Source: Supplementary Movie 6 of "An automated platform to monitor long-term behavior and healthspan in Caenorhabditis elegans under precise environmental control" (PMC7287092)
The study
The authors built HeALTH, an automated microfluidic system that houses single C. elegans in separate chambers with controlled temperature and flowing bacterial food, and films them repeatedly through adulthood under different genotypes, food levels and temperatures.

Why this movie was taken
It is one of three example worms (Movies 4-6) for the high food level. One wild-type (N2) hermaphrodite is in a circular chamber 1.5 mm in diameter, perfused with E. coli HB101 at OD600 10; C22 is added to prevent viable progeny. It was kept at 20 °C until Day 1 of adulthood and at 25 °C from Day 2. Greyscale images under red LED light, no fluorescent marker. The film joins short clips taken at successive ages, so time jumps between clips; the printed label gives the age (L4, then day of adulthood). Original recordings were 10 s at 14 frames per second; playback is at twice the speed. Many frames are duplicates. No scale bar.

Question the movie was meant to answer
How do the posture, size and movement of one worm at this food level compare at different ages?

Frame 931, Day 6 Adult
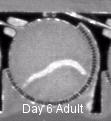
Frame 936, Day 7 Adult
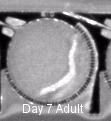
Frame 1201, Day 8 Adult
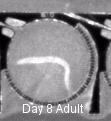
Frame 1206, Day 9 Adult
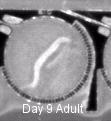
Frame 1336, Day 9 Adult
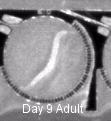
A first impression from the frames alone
Movement persists at one end while whole-body waves are lost. Seen: after whole-body swimming on Day 5, movement on Days 6-8 is mainly in the half leading to the faint tip, and on Day 9 one bend enters about a third of the trunk and stalls. By Day 10 no movement is seen. Inference: if this tip is the head, control of head and neck muscle may outlast propagation along the trunk, giving a front-to-back order of motor loss. Foraging head movements during dwelling would look the same, so this is not yet a decline signature.

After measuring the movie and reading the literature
Ageing worm's bending narrows to one end
In one-a-day ten-second clips, four of five wild-type worms had middle-aged days when they bent mainly one end of the body, a stage of worm ageing already described as weak movement, and the movies cannot tell whether the rest of the body was unable to move or simply unused.

No movie here marks the head or gives a controlled stimulus, so whether the trunk of an old worm cannot bend or merely does not bend is untested. What can be checked is where bending occurs.

I traced centrelines after correcting for camera drift and measured bend variation by thirds of the body. In Movie 6 the worm swims on Days 4 and 5. On 2 of the 4 days named by the first reader, Days 6 and 7, bending is almost confined to one third (0.22/0.05/0.05 and 0.10/0.04/0.03 rad). Day 8 is at noise and the stiff body rocks as a whole. On Day 9 a bend travels from one end to about mid-body and stalls; its concentration at one end (0.68 of variance) is no greater than in the same worm at L4, Day 2 or Day 5. Movement is not clear on Day 10. The faint-tip marker fails: the moving end is dimmer on Days 5-7 and brighter on Days 8-9.

Across five wild-type worms, one-ended clips make up 1 of 13 moving clips up to Day 5 and 9 of 18 on Days 6-12, in 4 of 5 worms. The trend is indicative only: clips from one worm are not independent, the criterion came after seeing Movie 6, and many young clips had to be excluded. In Movie 4 the pattern leads directly into stillness. Against a one-way loss, Movie 5 returns to graded movement, Movie 1 is still and then moves one end again, Movie 6 bends deeper on Day 9 than on Days 7-8, and Movie 2 lacks the pattern. Nearly still clips also occur in young worms.

The best reading is the ordinary weak-movement stage of worm ageing, mixed with dwelling at high food and the usual larger bending near the head. That the moving end is the head is my inference from the bend travelling inward on Day 9.

The paper plots the loss of swimming, low movement at this food level and one along-body curvature kymograph, and counts swimming body segments as a predictor. A flow pulse did not significantly change population raw movement at OD 5, but that does not separate body regions. I found no statement of which region stops first. PMC9524676, which I opened, already defines a stage of worms fixed in place with head and body postural changes. What remains new is only a small on-chip description; the proposed mechanism is neither supported nor excluded.

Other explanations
Probabilities with the main reading sum to 1; the main 75% already includes the unresolved ageing/dwelling mix.
(1) True front-to-back neuromuscular loss, the trunk unable to be recruited: about 10%. For: more one-ended clips with age; in the paper a stronger flow pulse did not significantly raise population raw movement in N2 at OD 5, which is an indirect hint only. Against: bend reaches mid-body on Movie 6 Day 9 after shallower Days 7-8; Movie 5 recovers to graded movement.
(2) Moving end is the tail in the Movie 6 clips: about 10% as the explanation of the pattern. For: narrower on Days 5-7 and the slide direction. Against: inward-travelling bend on Day 9.
(3) Passive rocking, wall contact or confinement limiting one part of the body: about 5% for Days 6, 7 and 9, likely for Day 8. For: equal end displacement on Day 8; the authors describe confinement that turns swimming into crawling-like movement. Against: shape changes at one end on Days 6, 7 and 9.
Within the main reading, pure dwelling without decline stays possible for Days 6-8: young worms are nearly still on Movie 6 Day 3 and Movie 5 Day 4.
Camera drift and segmentation noise: excluded for Days 6, 7 and 9; not for Day 8.

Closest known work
Nearest, opened: PMC9524676 defines a 'weak movement' period in which worms stay at one plate location with repetitive head and body postural changes, between vigorous movement and non-moving life, and says this follows the standard scheme (citing Herndon 2002). Same: the stage and order. Differs: plates, large populations, no along-body curvature. Left as new: only a per-third bend measure in five worms on a chip, which is a description, not a new phenomenon.
PMC3604732 (opened): head movement becomes more irregular with senescence relative to the body; crawling on agar.
PMC2877737 (search opening only): frequency falls but coordination is 'strikingly preserved until very old age', against early propagation failure.
PMC2834598 (search opening only): swimming alternates with quiescence in liquid.
PMC4102393 (search opening only): CeleST swim measures.
Herndon 2002 not opened; its head/tail-only class is from memory, a lead only.

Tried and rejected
Motion maps alone: they mix rocking with bending, and full-frame registration is biased by the static label. Head from wave lag: beats near the sampling limit. Head from faintness or width: inconsistent between days. Head from slide direction: small and opposite to simple forward crawling. Automated one-ended flags from bad fits were not counted (Movie 6 Day 15; Movie 4 Day 2; Movie 5 Day 1; Movie 1 Days 3, 5, 12, 17). Movie 4 Day 11 was kept by eye but failed the stricter length check, and Movie 5 Day 12 failed on fitted frames (22 of 34), so neither is in the 9 of 18. Stimulus and head-marker tests cannot be run on these movies.

